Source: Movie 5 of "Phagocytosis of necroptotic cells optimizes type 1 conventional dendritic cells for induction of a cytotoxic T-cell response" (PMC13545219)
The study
The authors engineered mouse TC-1 lung carcinoma cells so that cumate switches on either BimS (designed to trigger apoptosis) or a self-oligomerizing RIPK3 (designed to trigger necroptosis). They then compare how debris from the two lines affects mouse conventional dendritic cells and T cells.

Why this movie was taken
It is part of validating the cell lines. It shows TC-1-iBimS cells with GW806742x (2 µM in the methods), an inhibitor of MLKL, the protein that forms membrane pores in necroptosis. Cumate (800 µg/mL in the methods) is taken to be present, but the frames carry no treatment label. Single panel, Incucyte live-cell imaging: grey is the transmitted-light image; red is Cytotox Red Dye, which enters cells whose plasma membrane has become permeable. The printed clock runs from 0 h to 21 h, about 1 h per frame. Scale bar 400 µm; field 1.75 x 1.29 mm.

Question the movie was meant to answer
With the MLKL inhibitor present, what happens over time to the shape, number and dye uptake of cells carrying inducible BimS?

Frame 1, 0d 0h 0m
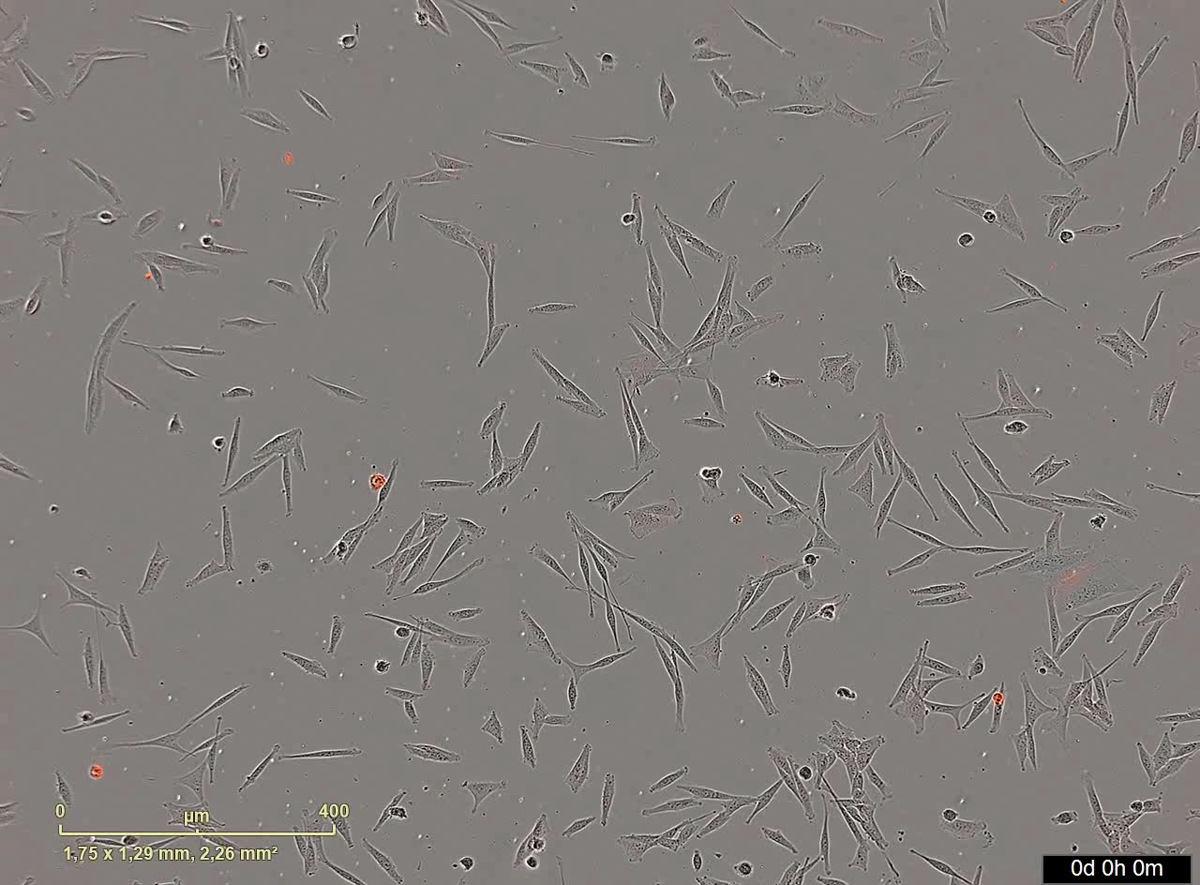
These mouse lung carcinoma cells carry a death switch that, at this first time point, has yet to show an effect across the population. Cumate should release repression of the transgene so that the cells make BimS, a BH3-only protein. From other work, BimS neutralises pro-survival BCL-2 proteins and promotes BAX/BAK activation. Mitochondria then release cytochrome c, and caspases dismantle the cell, typically through shrinkage and blebbing while the plasma membrane still excludes dye. Without phagocytes to clear them, such corpses usually become leaky later (secondary necrosis), so Cytotox Red reports membrane failure rather than the start of apoptosis.

GW806742x tests whether MLKL contributes. If BimS kills through mitochondria and caspases, death should proceed despite the inhibitor; protection would point toward necroptosis, although this movie alone has no inhibitor-free comparison.

For now, most cells are adherent, spindle-shaped or polygonal, with long processes that imply intact adhesion and cytoskeleton. They grow sparsely, singly and in small clusters, and nearly all exclude the dye. A few compact, rounded cells could be dividing, loosely attached or dying, and only a handful of cells or fragments are clearly dye-positive, probably background death from culture and plating. Transcription, translation and BimS build-up should impose a delay before widespread death.

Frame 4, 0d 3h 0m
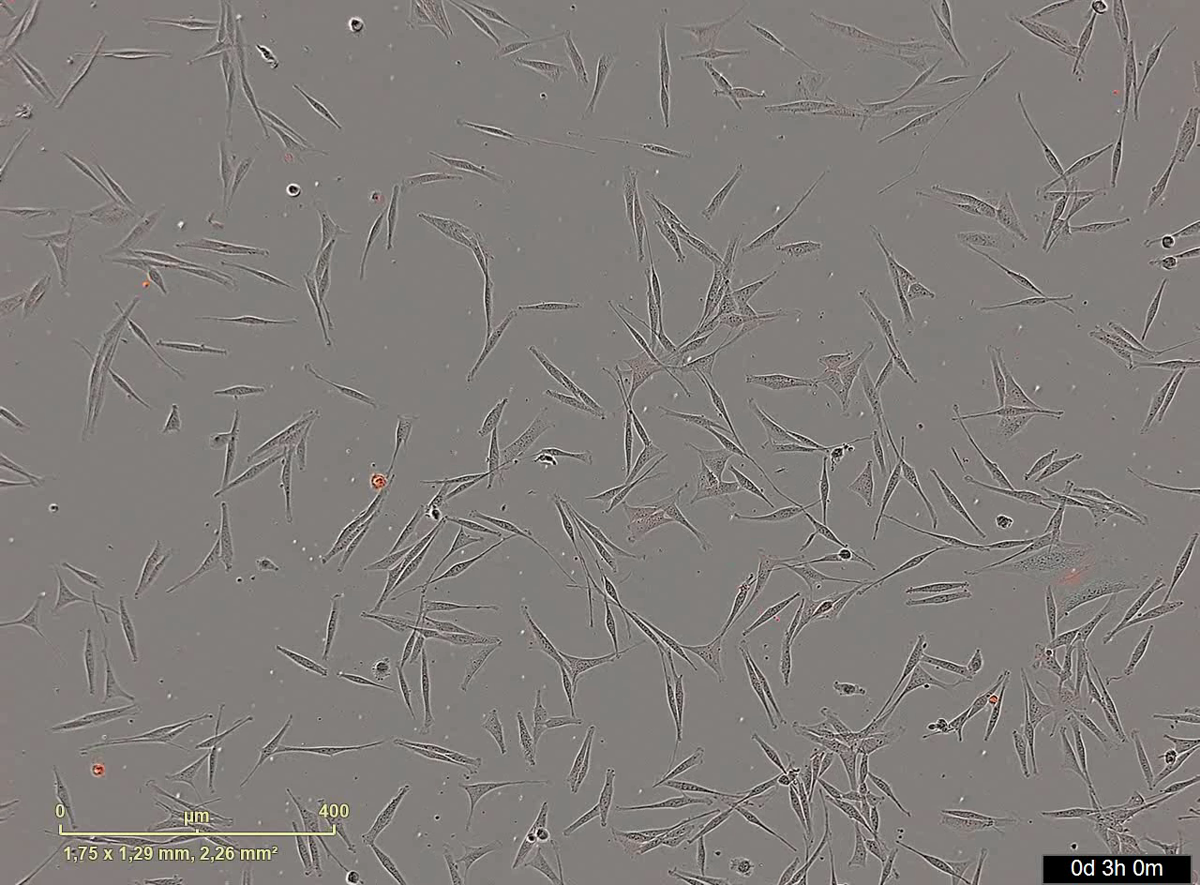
Most of the population is still healthy at 3 h: cells have spread, lengthened their processes and joined more neighbours, so adhesion and cytoskeletal remodelling continue. The cell cycle probably runs on too. Some of the compact cells seen at the start have flattened back onto the substrate, including an oval cell that became an elongated doublet and then spread, best explained by mitosis finishing.

Against this, a few scattered cells now look like early apoptosis. The clearest is a small spindle cell, spread and attached at 2 h, that is a dye-free cluster of blebs by 3 h; another spindle cell, joined to a chain of neighbours, also becomes knobbly within that hour. Blebbing with an intact membrane fits caspase-driven actomyosin contraction, probably in cells that reached a lethal BimS level first, although background death cannot be excluded. The sign is not specific: one oval, shortened cell and one round cell have also become lobed, and cells rounding up for mitosis can bleb as well, so a lobed outline does not yet tell us their fate.

Dye-positive cells remain a handful, mostly the same corpses as before, so membrane failure has not yet spread. It is too early to judge whether MLKL inhibition matters.

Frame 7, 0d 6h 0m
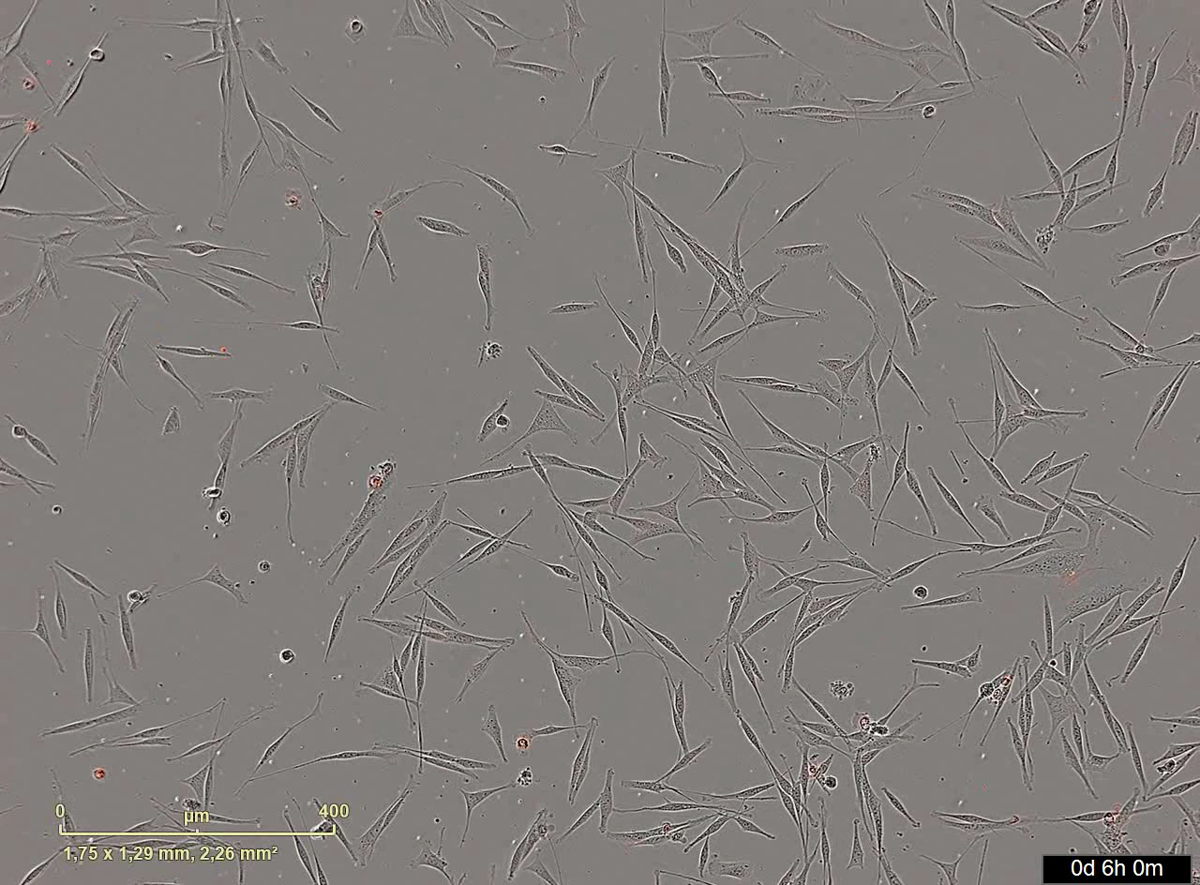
BimS-driven death now seems to be starting cell by cell while most of the population stays spread and dye-excluding. Several attached cells collapse abruptly: one that had only just flattened at 3 h and stretched out at 4 and 5 h is a dye-negative cluster of blebs by 6 h, so recent respreading gives no protection. The lower cell of a chain collapses in the same hour. Probably each crosses its own threshold for BAX/BAK activation, then caspases trigger contraction and detachment within an hour.

Membrane failure can follow quickly. The small spindle cell that blebbed at 3 h takes up Cytotox Red by 4 h, and a round cell that is blebbed but dye-negative at 5 h does so by 6 h, fitting secondary necrosis. Another goes from spindle to compact and dye-positive between 3 and 4 h, so any blebbing stage was missed by hourly sampling, or it lysed differently.

Blebbing alone does not mark commitment, however. Two dye-free cells that were lobed at 3 h are rounder at 4 and 5 h and have flattened out by 6 h, which fits mitotic rounding with surface blebs, or recovery from a sublethal insult. Collapse followed by dye entry is the safer sign of death. This apoptosis-like sequence proceeds with the MLKL inhibitor present, though too few cells have died to exclude background death or judge any protection.

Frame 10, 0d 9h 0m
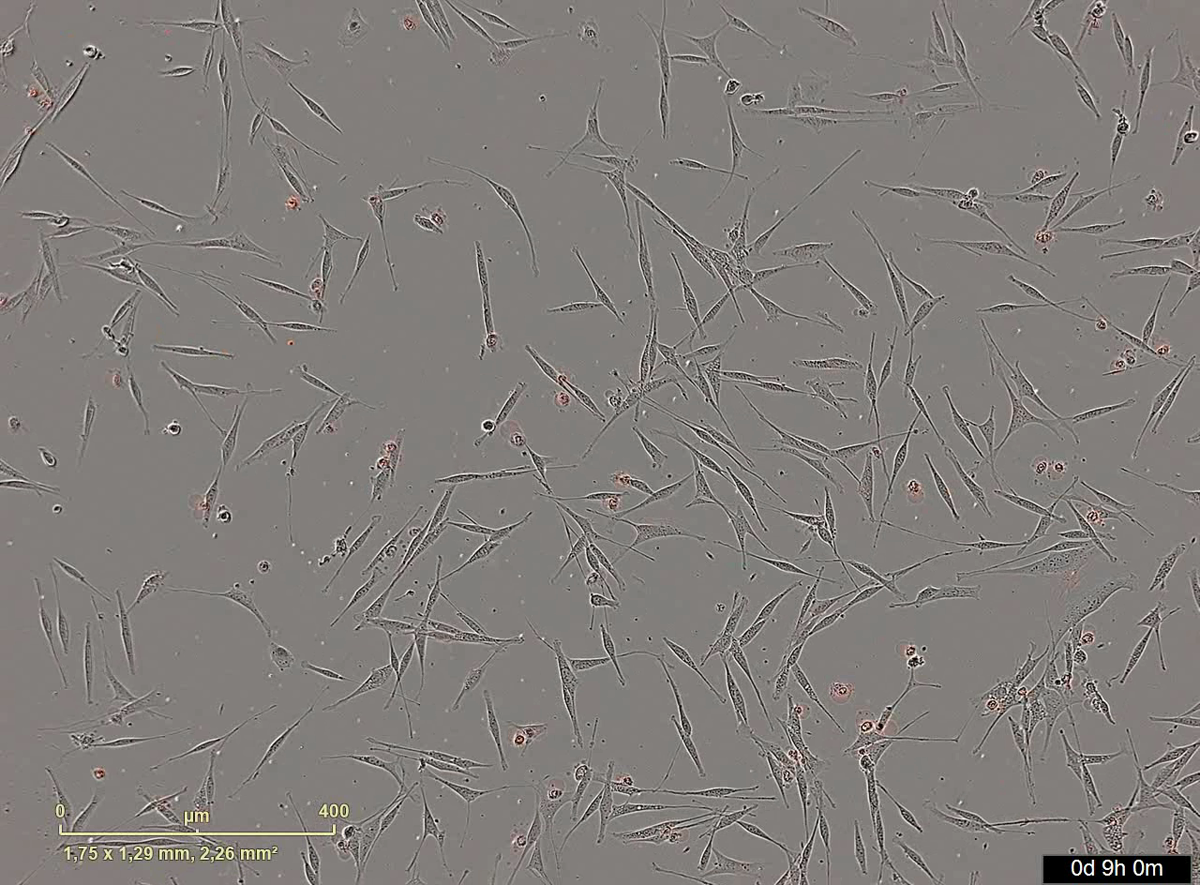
BimS-driven death is now spreading through the population, and it follows a recognisable order: collapse, blebbing, then membrane failure. One isolated oval cell is still attached at 7 h, becomes a cluster of blebs by 8 h and takes up Cytotox Red by 9 h. Two neighbouring spindle cells do the same an hour earlier, blebbing dye-free at 7 h and staining by 8 h. Permeabilisation thus follows blebbing within about an hour.

Several stained corpses now carry a pale, swollen envelope around a compact core, as expected when a condensed apoptotic cell loses osmotic control. Known routes to late leakage do not need MLKL. Caspase-3-cleaved gasdermin E is one. NINJ1, which swelling activates, is another, but in fibroblasts dying by apoptosis its loss cut the release of large molecules without stopping a small membrane-impermeant dye from entering (PMC10657445). Cytotox Red entry therefore need not report NINJ1 rupture; which route acts here is unknown.

Dye-positive cells rise from a handful to a few dozen, making background death an unlikely explanation, and the MLKL inhibitor clearly does not block death. Most cells remain spread, and two round cells flatten again, probably completing mitosis, so commitment is still staggered.

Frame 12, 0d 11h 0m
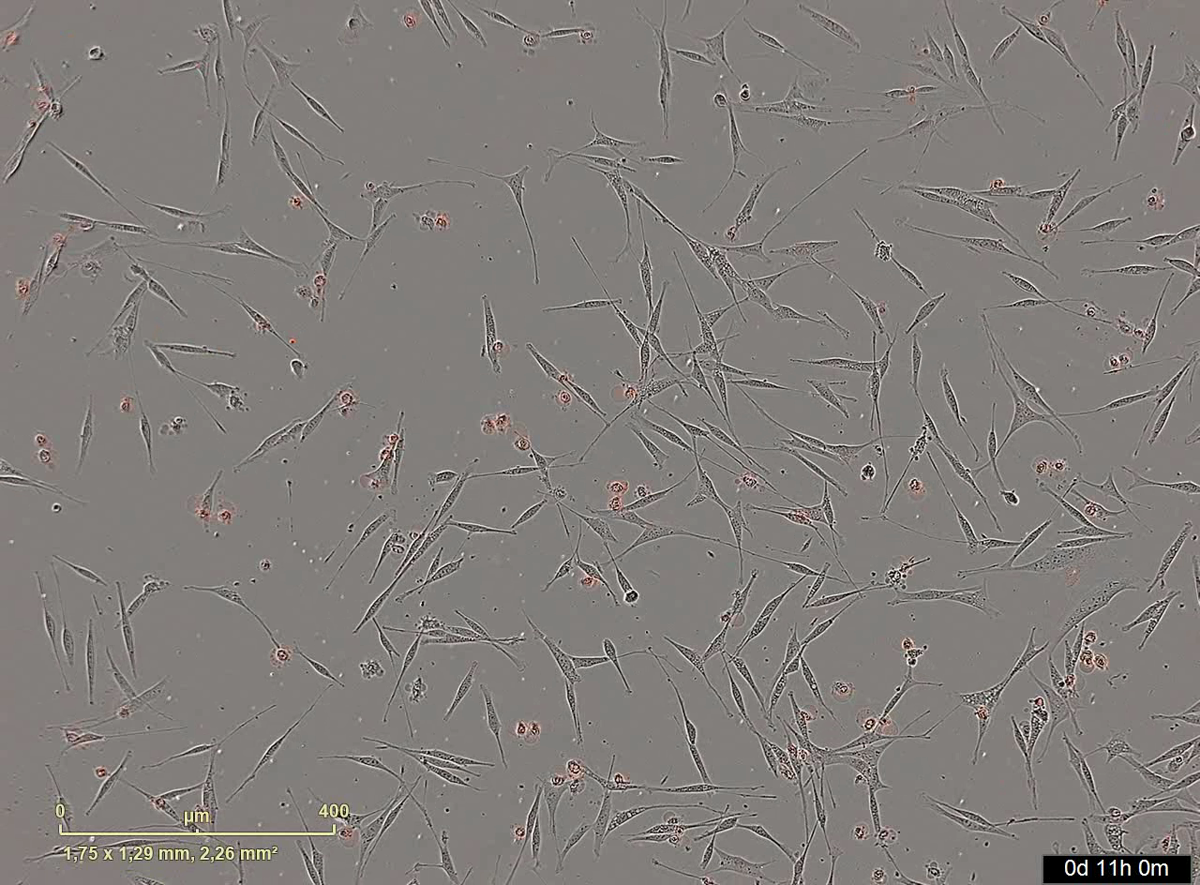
BimS-driven death keeps recruiting cells, and its later stages now run at visibly different speeds. One attached spindle cell collapses into dye-free blebs by 10 h and takes up Cytotox Red by 11 h, repeating the earlier order. A round cell blebs at 10 h and becomes two stained bodies an hour later. It may have died during or just after division, or it may simply have fragmented.

Other cells are slower. A compact, rough cell present at 9 h excludes dye at 10 h and stains only by 11 h, so the roughly one-hour lag noted earlier is not universal. Probably caspase activity and the resulting membrane damage build up at different rates.

Several fresh blebbed clusters are still dye-free at 11 h, so Cytotox Red undercounts dying cells. Stained corpses increase moderately, but most cells remain spread, and a rounded pair at 10 h gives way to spindle cells, probably completing division. MLKL inhibition still does not stop this apoptosis-like sequence.

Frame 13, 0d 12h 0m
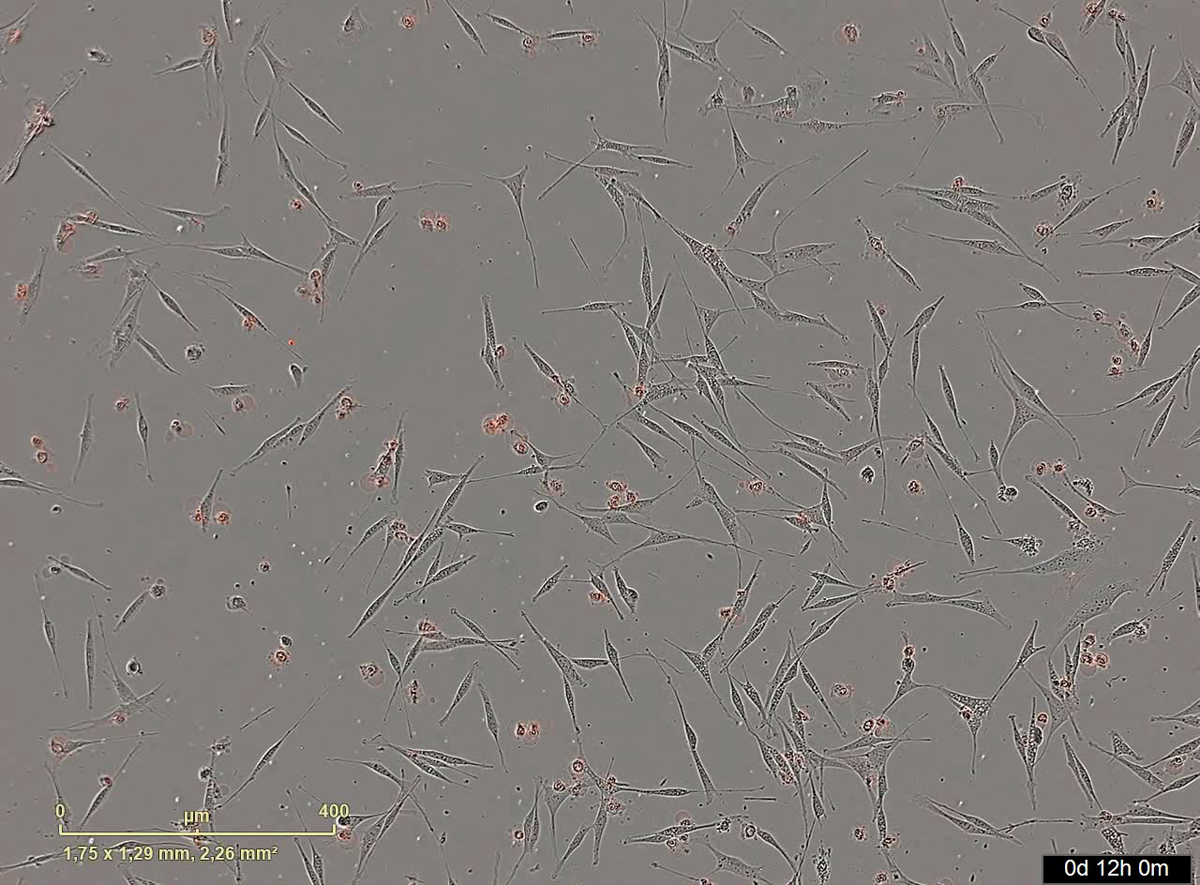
The cells that were blebbing at 11 h have now largely lost their membrane barrier, while others enter the same sequence behind them. At least half a dozen dye-free blebbed clusters, some isolated and some still lodged among spread neighbours, take up Cytotox Red by 12 h, several with the pale swollen envelope seen before. This supports reading those clusters as dying cells the dye had not yet counted.

New clusters replace them: a smooth round cell at the tip of a process becomes dye-free blebs, and several more appear among spread cells. Cells therefore probably still reach lethal BimS levels at different times, keeping death asynchronous. Not every compact cell hurries: one rounded cell excludes dye at both times.

Most cells remain spread, and one round cell gives way to a flatter body beside its spindle neighbour, perhaps respreading. With MLKL inhibited, membrane failure still follows blebbing, probably as secondary necrosis.

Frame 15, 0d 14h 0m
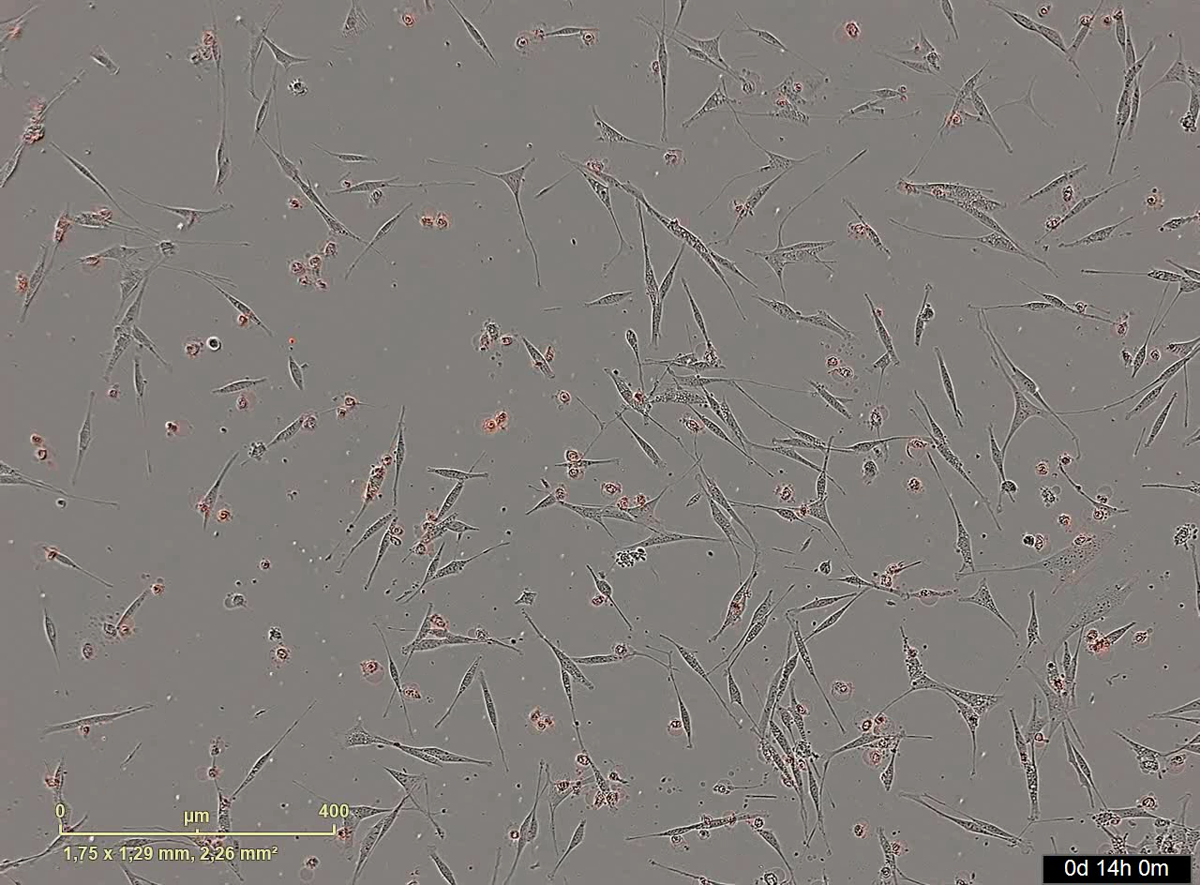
BimS-driven death is now eroding the attached population as well as adding corpses: several spread cells present at 12 h are gone or reduced to bodies, although most survivors remain elongated. One long spindle cell shortens and turns lumpy by 13 h, then takes up Cytotox Red by 14 h. Another is still stretched at 13 h but a group of blebs an hour later, while a nearby cluster of spindle cells becomes several stained bodies. The collapse fits caspase cleavage of adhesion and cytoskeletal proteins, which would make cells contract and let go.

Timing still varies. A rounded cell at 13 h is probably the source of a paired, dye-free bleb cluster at 14 h, whereas one compact, rough cell excludes dye throughout these two hours. Membrane failure therefore is not locked to a fixed delay after rounding. With MLKL inhibited, continued collapse and dye entry favour apoptosis followed by secondary necrosis, though shape alone cannot prove caspase dependence.

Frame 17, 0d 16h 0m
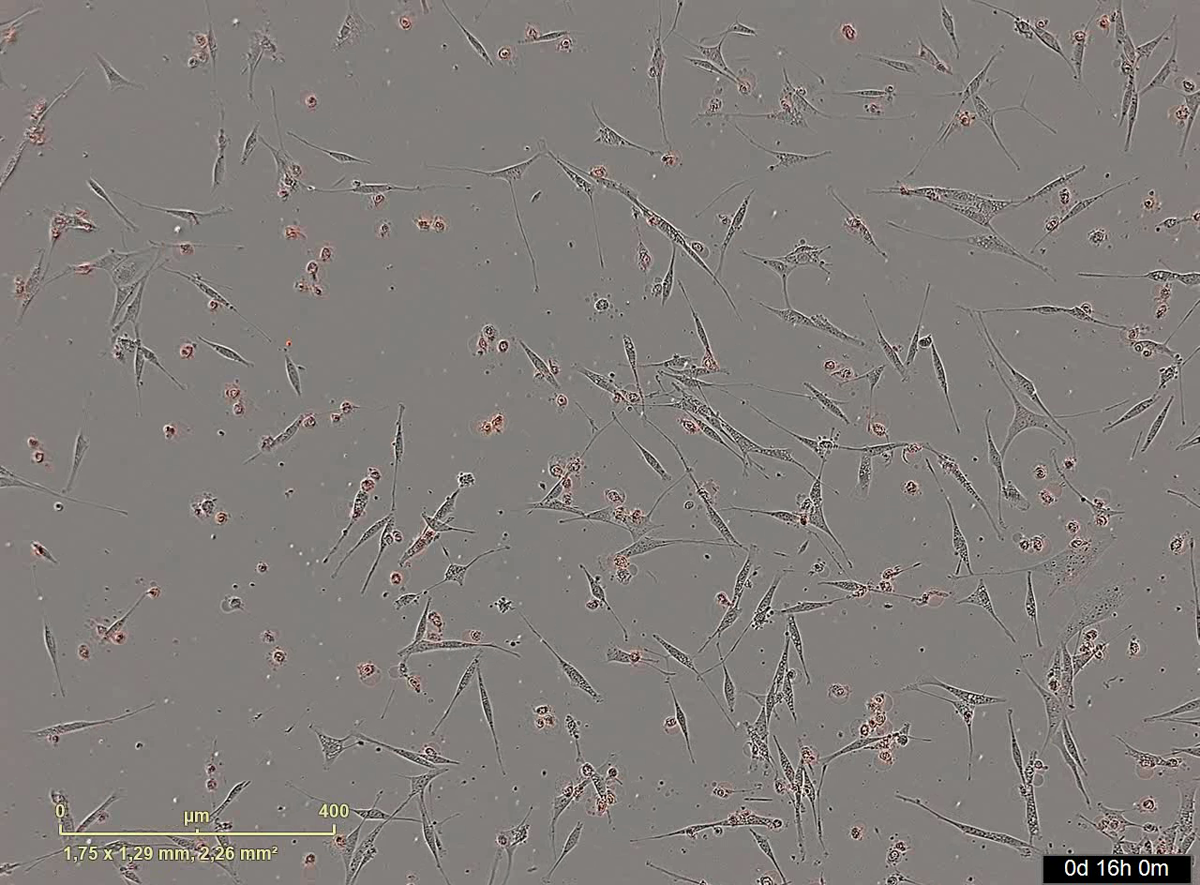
BimS-driven death continues to thin the attached population, and a close pair of dying cells or fragments shows that the membrane barrier fails independently in each. The paired bleb cluster that was dye-free at 14 h becomes one stained, swollen body beside a compact, dye-free one by 15 h. By 16 h the second has also swollen, with a thin envelope and faint staining, which fits osmotic failure after condensation.

New collapses remain abrupt. A small angular cell elongates by 15 h, yet is a dye-free bleb cluster at 16 h, so a cell can still be remodelling its shape an hour before execution. Other fresh blebs appear among interconnected spindle cells.

Not every compact, rough cell is committed: one dye-free at 14 h apparently lengthens and respreads by 16 h, possibly after mitosis. Many elongated cells still exclude dye, perhaps because BimS levels or BCL-2 buffering differ. MLKL inhibition still leaves the blebbing-then-leakage sequence intact.

